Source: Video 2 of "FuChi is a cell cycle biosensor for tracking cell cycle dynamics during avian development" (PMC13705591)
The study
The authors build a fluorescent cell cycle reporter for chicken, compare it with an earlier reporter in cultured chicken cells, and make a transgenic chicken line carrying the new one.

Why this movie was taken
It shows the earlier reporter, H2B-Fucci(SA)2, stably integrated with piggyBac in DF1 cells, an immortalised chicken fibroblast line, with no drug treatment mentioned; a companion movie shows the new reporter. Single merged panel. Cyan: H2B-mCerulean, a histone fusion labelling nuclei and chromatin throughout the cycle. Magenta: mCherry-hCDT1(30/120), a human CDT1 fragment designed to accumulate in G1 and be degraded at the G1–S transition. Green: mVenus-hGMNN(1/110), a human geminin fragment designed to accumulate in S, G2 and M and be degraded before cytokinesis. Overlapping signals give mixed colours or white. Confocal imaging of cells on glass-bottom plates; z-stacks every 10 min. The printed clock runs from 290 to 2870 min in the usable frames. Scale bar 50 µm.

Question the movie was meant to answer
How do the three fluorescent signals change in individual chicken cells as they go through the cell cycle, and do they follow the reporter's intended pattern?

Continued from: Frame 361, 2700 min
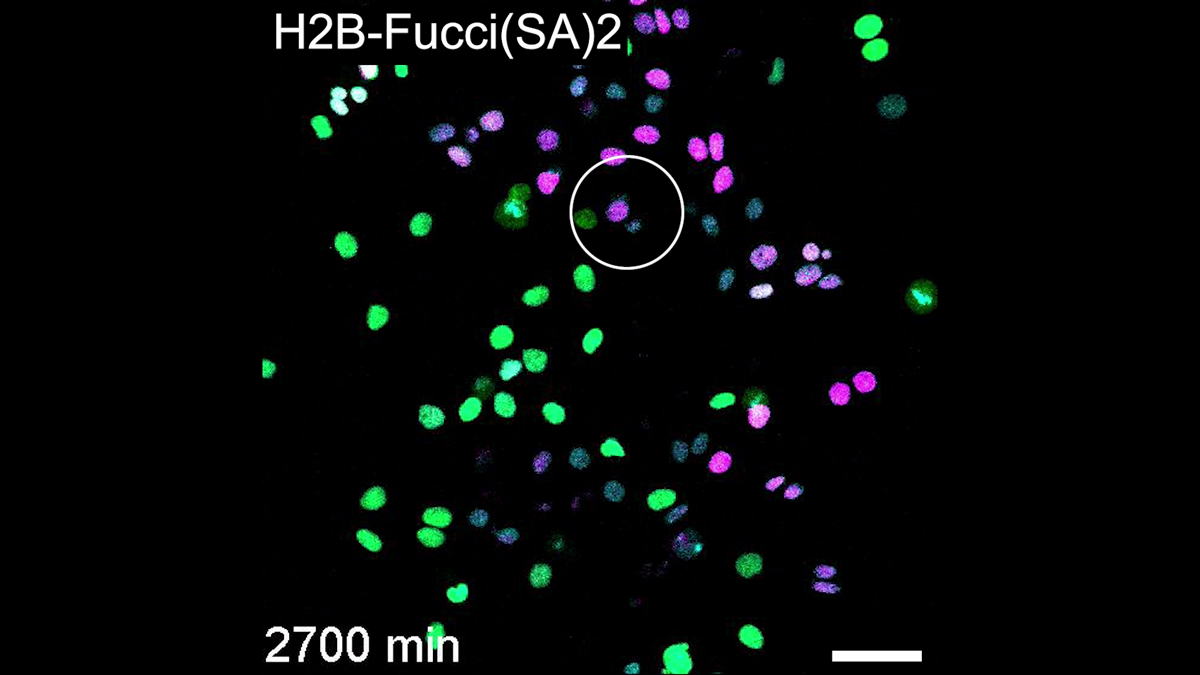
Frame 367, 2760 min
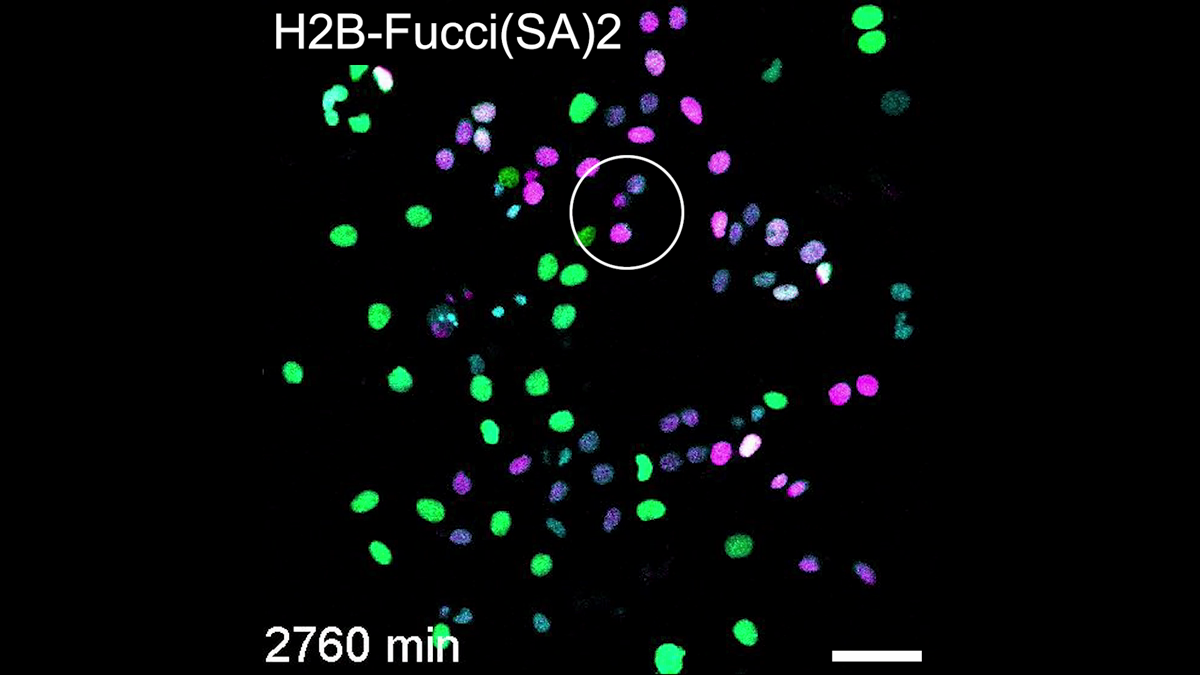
Another cluster of mitoses shows APC/C acting cell by cell, with geminin loss spanning anaphase. In two centre-left neighbours, geminin leaves the nucleus by 2720 min and surrounds metaphase-like plates at 2730 and 2740. At 2750 each cell has separated chromatin but still holds dim cytoplasmic geminin, and the pair that stays traceable is H2B-only by 2760. Destruction can therefore finish after separation, whereas in the far-right cell most geminin is gone at 2720, before two masses resolve at 2730. The large cell left of the circle waits longer, from envelope breakdown by 2700 to separation by 2750, perhaps because its checkpoint took longer to satisfy.

The right-of-centre cell's H2B-only daughters appear by 2730, so its anaphase can be roughly timed after all.

Several recent H2B-only pairs at right and lower centre gain CDT1 in G1. The upper-left trio becomes more geminin-dominant; the nucleus near them still holds both fragments. The speckled body travels across many cells, supporting a detached, dying cell.

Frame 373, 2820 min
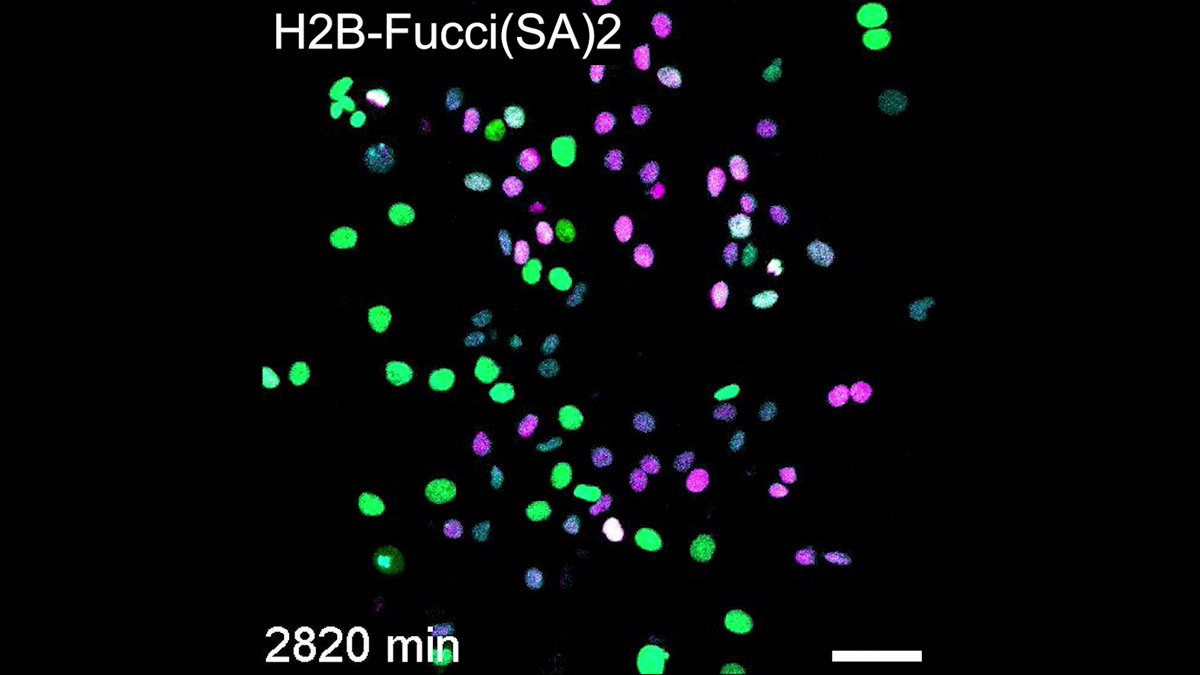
DF1 cells keep passing from mitosis into G1 and from G1 into S, each on its own timetable. A lower-left-central cell releases geminin by 2770 min and holds it around a metaphase-like plate from 2780 to 2800. Its geminin has gone by 2810, within one ten-minute step, though I cannot trace its daughters confidently. A lower-left cell starts between 2810 and 2820, when its nucleus gives way to condensed chromatin in geminin-filled cytoplasm.

Both centre-left mitoses can now be traced: four H2B-marked nuclei lie there by 2790 min. At 2820, about 70 minutes after division, they still show little CDT1, while older H2B-marked nuclei at top and lower centre strengthen it, consistent with gradual rebuilding in G1. The circled nucleus stays CDT1-rich and geminin-poor.

Several pale nuclei at right and upper left shift toward geminin, suggesting S entry. The upper-left double-positive nucleus still retains both fragments.

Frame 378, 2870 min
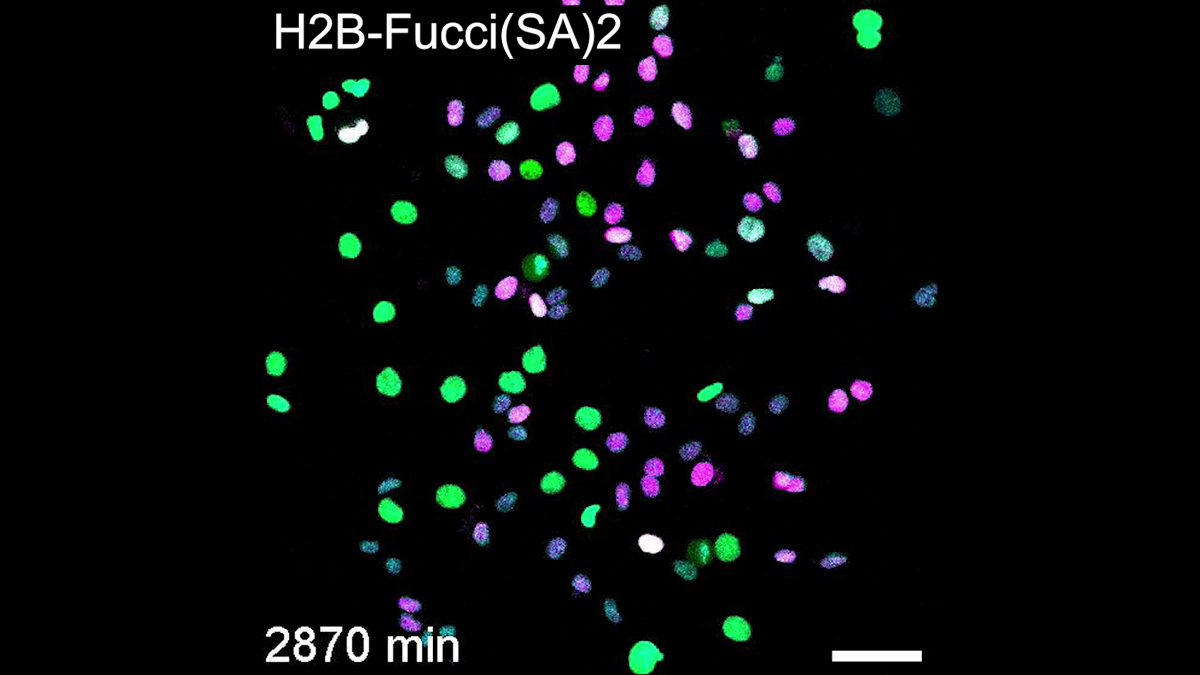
The DF1 cells are still cycling as the record ends. The lower-left cell holds a metaphase-like plate in geminin-filled cytoplasm at 2830 and 2840 min, but has two H2B-only masses by 2850, again fitting rapid APC/C-driven destruction around anaphase. One of a geminin-rich centre-left pair releases geminin by 2850–2860. At 2870 only one geminin-filled rounded cell remains; its position suggests the second cell has now entered mitosis and the first has lost its geminin, though I cannot identify daughters. A lower-right-central cell also releases geminin by 2860, while its neighbour's nucleus stays intact.

The four centre-left H2B-only daughters now disperse, and at least some show faint CDT1 about two hours after division; the small right-hand pair gains it too. The upper-left nucleus remains double-positive. Mitotic geminin loss therefore follows the intended pattern consistently, whereas CDT1 reports G1 late, exits slowly and varies between cells.

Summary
DF1 cells pass asynchronously through the cycle, read out as turnover of two human degron proteins beside H2B. From about 20 detectable nuclei at 290 min, the field reaches about 100 by 2870 min, probably mainly by division, with cells still in every stage. At mitotic entry, geminin floods the cytoplasm as the envelope breaks down and persists around metaphase plates. It is then lost around anaphase, usually within 10–20 minutes, as expected once the spindle checkpoint releases APC/C. Daughters begin with almost only H2B; CDT1 is faint from roughly 70 minutes and clear by about two to three hours. At G1–S, geminin usually rises first, consistent with APC/C-Cdh1 switching off, and CDT1 fades over the next hours, presumably through SCF-Skp2, the ligase for this fragment (PMC10958192). G1 length varies: some daughters reach geminin in five to six hours, while others stay CDT1-rich for over ten. Some cells are binucleate and divide abnormally, and at least two appear to die.

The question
The movie answers it partly. Geminin follows its design convincingly: it is nuclear until mitosis, then destroyed around chromosome separation (clock 340–350, 2120–2170 and 2590–2620 min), although a little can outlast separation (2750). CDT1 follows more loosely. It marks G1 in most cells but appears late (1270–1410), is weak in one clone, and commonly overlaps geminin after apparent S entry (830, 1200, 2500–2640). Two nuclei do the reverse, losing CDT1 with little geminin present (1040–1070, 1650–1710). Even H2B is not universal: two geminin-positive nuclei near the centre lack it from about 2510 min. Without an independent S-phase marker, the movie cannot place G1–S exactly or explain the overlap. Saturated display, focus changes and integration differences limit intensity comparisons.

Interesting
1. Touching geminin-rich nuclei become one rounded mitotic cell at 750, 1680, 1760 and 2220 min. These cells are about 20–24 µm across, against 15–20 µm in most other mitoses, and three of them leave three or four H2B masses; the fourth leaves view. Multipolar mitosis of binucleate cells is likely, as seen in other tetraploid cells (PMC3208627). At least two far-right products remain CDT1-rich at 2870, over ten hours after division. Confidence is moderate to high for binucleate parents, moderate for extra poles. Tests: label centrosomes, tubulin and membranes, and count chromosomes.

2. One upper-left nucleus, probably a product of the 780 min abnormal division, stays high in both fragments from about 1110 to 2870 min without dividing, while its projected area nearly doubles by 2550. Stalled S or G2, or expression beyond SCF-Skp2's capacity, could explain it. Beside it, three small nuclei travel together and switch together, from CDT1-rich at 2240 to geminin-dominant by about 2730, and probably share one cytoplasm. A rosette of nuclei in the companion DF1 movie also switches in step. Confidence is moderate, since membranes are invisible and the large nucleus is partly hidden around 2690–2750. Tests: add a membrane marker and follow EdU or PCNA.

3. The upper-right sisters, CDT1-rich for hours, diverge near 1700 min. One accumulates geminin, clears CDT1 by about 1860 and enters an unusually large mitosis near 2490. The other drops CDT1 within about an hour, gains almost no geminin and stays low in both until the end, about 19 hours. It may be arrested in a state the reporter cannot name, or may have silenced its reporters. Tests: PCNA imaging, EdU, p21 staining and reporter mRNA measurement.

